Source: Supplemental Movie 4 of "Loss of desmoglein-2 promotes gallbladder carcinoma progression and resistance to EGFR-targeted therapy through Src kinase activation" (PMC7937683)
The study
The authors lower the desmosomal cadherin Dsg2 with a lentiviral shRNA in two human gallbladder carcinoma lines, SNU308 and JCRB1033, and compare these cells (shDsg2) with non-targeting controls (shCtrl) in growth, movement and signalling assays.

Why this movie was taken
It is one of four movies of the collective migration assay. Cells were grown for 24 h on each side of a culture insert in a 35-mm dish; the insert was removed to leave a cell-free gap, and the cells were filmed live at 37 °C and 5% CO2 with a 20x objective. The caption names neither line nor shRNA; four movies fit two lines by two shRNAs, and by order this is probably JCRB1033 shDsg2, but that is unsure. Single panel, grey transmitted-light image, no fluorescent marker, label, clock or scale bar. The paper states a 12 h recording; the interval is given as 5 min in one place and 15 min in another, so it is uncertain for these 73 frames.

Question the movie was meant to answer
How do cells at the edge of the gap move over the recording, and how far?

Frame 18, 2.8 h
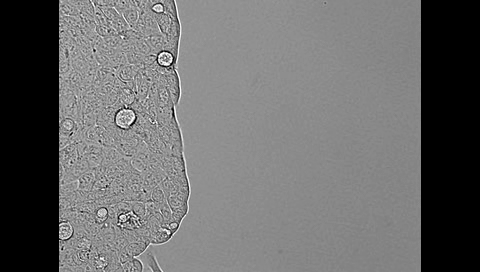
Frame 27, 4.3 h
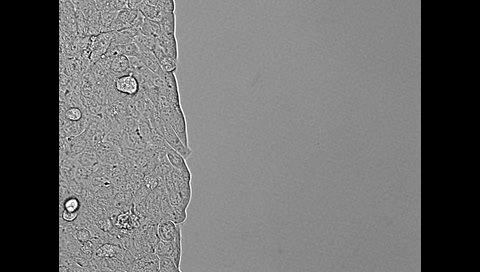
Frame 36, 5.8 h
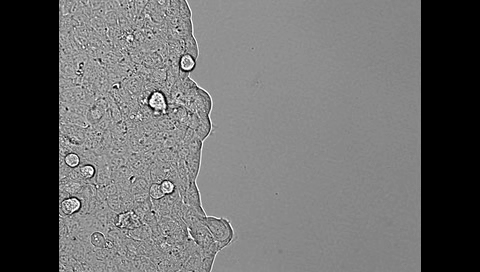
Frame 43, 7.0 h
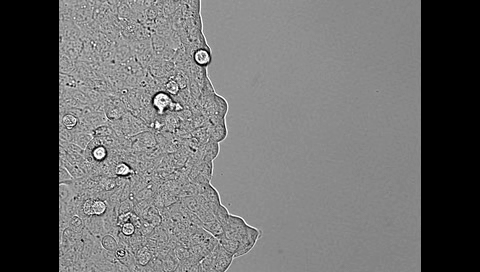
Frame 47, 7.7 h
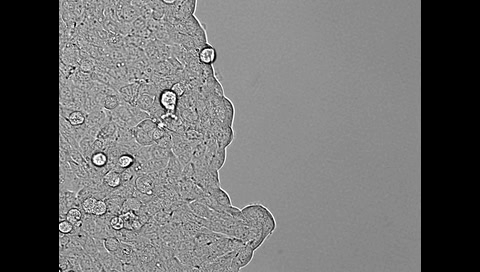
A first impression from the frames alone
The long-lived leader lobe grows from a healed indentation where two stretches of margin met. Seen: at about 2.8-3.7 h slender cells from beyond the lower margin join the border and close the notch. A large oval cell lies there by 3.7-4.3 h. The first and most persistent lobe bulges from this place at 4.7-5.3 h and leads to 12 h. Known: in other epithelia leader fingers are often linked to convex, high-curvature or pre-stressed edge sites, whereas this site had been concave. Inference: merging of two edges may leave a misaligned or weakened contractile cable, immature junctions, or a large cell under less lateral restraint, any of which could set the leader site. It could also be chance, or general crowding from below.

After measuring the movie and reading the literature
Leader lobe grows beside a filled notch
In one event, a long-lived bulge at the edge of a moving cancer-cell sheet began next to a notch that had just been filled by arriving cells, but about one cell away from the join, and counts across four movies show no sign that bulges favour former notches.

Two tests the claim needs could not be completed. A push from behind could not be measured, because flow vectors near the front were too few and the source of the arriving cells is out of view. A bias of lobes to healed notches could not be tested cleanly: 0 of 3 other movies showed a clear join, and the automatic notch tracker missed the focal notch.

What is seen is one event. A notch lies between two stretches of margin by frames 13-18. Slender cells then rise from below the field, and by frames 23-28 the recess is filled. Its depth falls from 8.3 to 2.3 px. A bulge starts at frames 28-29 and protrudes nearly 12 px by frame 43. A fixed piece of debris shows no drift.

Closer tracking changes the meaning. The lobe starts about 21 px below the join, roughly one cell. The join is not erased; it becomes the dent on the lobe's upper side and deepens again to 8 px by frame 36. A bright cell boundary ends in that dent. The oval cell stays in the second row. The front cell is a neighbour that seems to have come from below as well, but the link between frames 28 and 29 is weak (r 0.43) and earlier history rests on the eye.

The simplest account is that a group of cells from the adjoining margin filled a recess and kept going, and one of its edge cells bulged between ordinary dents. This cause is inferred. A torn cable, immature junctions or pulling followers are untested, since actin, myosin and forces were not imaged.

Chance is a serious rival. Between 73 and 84% of this margin lay within 16-20 px of a recent notch. Over four movies, 21 of 47 new lobes began within 16 px of a recent notch, against about 28 expected, and 5 of 18 ended notches became lobes, against about 5. These counts are crude, but none favours the idea. A fixed-height count was higher here (6/15) than in Movies 1-3 (0/29, 5/18, 4/20), but it mixes in sideways sliding.

The paper reports only greater migration after Dsg2 loss. Fig. 2D shows this end point as SNU308 shDsg2, correcting the assumed line; Fig. S4 holds other assays. The nearest paper, on leaders chosen by followers, measures forces but does not test joins; others treat edge shape or meeting tissues. Interest is low.

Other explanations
Chance closeness, 25%: five notches detected at frames 13-25 put 73% of the usable margin within 16 px and 84% within 20 px of a former notch. The event count shows no excess, 21 of 47 against about 28. It can also hold together with the best explanation.
A weak or misaligned contractile cable or immature junction at the join, 7%. For: the bulge starts 0-5 frames after filling. Against: the join lags and re-deepens; no excess of lobes near notches. Actin and myosin not imaged, so untested.
Follower cells pulling on a future leader, 5%: the oval cell lies directly behind; no force data, untested.
Large oval cell under less restraint becomes leader, 2%. Against: it stays in the second row.
Edge or drift artefact, under 1%: the bulge is plain by eye; debris is fixed.

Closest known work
Nearest: PMC6110746 (opened in passages): followers show raised traction and stress before a leader appears; patterned high-curvature beaks hardly change leader spacing. Same: a leader with a distinct cell behind. Differs: forces measured, no join of margins.
PMC4831833 (opened in passages): cross-shaped MCF7 and MDCK sheets; cells at the cross vertex moved 64% slower than at concave intersections and sides; MDCK leaders about every 125 um from the vertex. Same: concave sites advance readily. Differs: moulded shapes, not a filled notch.
PMC9276766 (opened in passages): an inner tissue squeezes between two outer ones in 7 of 14 collisions. Same: movement at a meeting place. Differs: three whole tissues.
PMC12527913 (opened in passages): crawling at convex, purse-string movement at concave edges. Differs: no filled notches.
Left as new: only one description of a lobe beside a filled notch. A lobe seeded at a joined notch did not appear in ten title-and-abstract searches.

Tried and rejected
Event test: its notch tracker failed to link the focal notch at frames 22-28, so it lists the focal lobe (frame 29, y 243) as 122 px from a notch although by a check the notch was about 20 px away. It thus misses the case one can see, and its lack of excess is weak evidence; it also uses all notches, not healed ones, and a lasting notch cannot be a lobe, which lowers the counts. No excess in any movie: within 16 px 3/9, 6/17, 8/13 and 4/8 against 4.4, 9.9, 9.2 and 4.5 (this movie, then Movies 1-3).
Fixed-height counts went the other way: notches became lobes after 12 frames in 6/15 repeated detections here, 0/29, 5/18 and 4/20 in Movies 1-3. These are not independent and mix in sideways sliding: the y 228 notch scored as a +10 lobe had moved up to y 207.
Interior flow by template matching passed a synthetic shift but gave few confident vectors near the front. Edge-shape correlation over 12 frames was -0.07 here, 0.58, 0.10 and 0.36 in Movies 1-3: no strong reversal. The Movie 2 edge fit fails late; frames to 55 used. Oval-cell tracking by template failed.

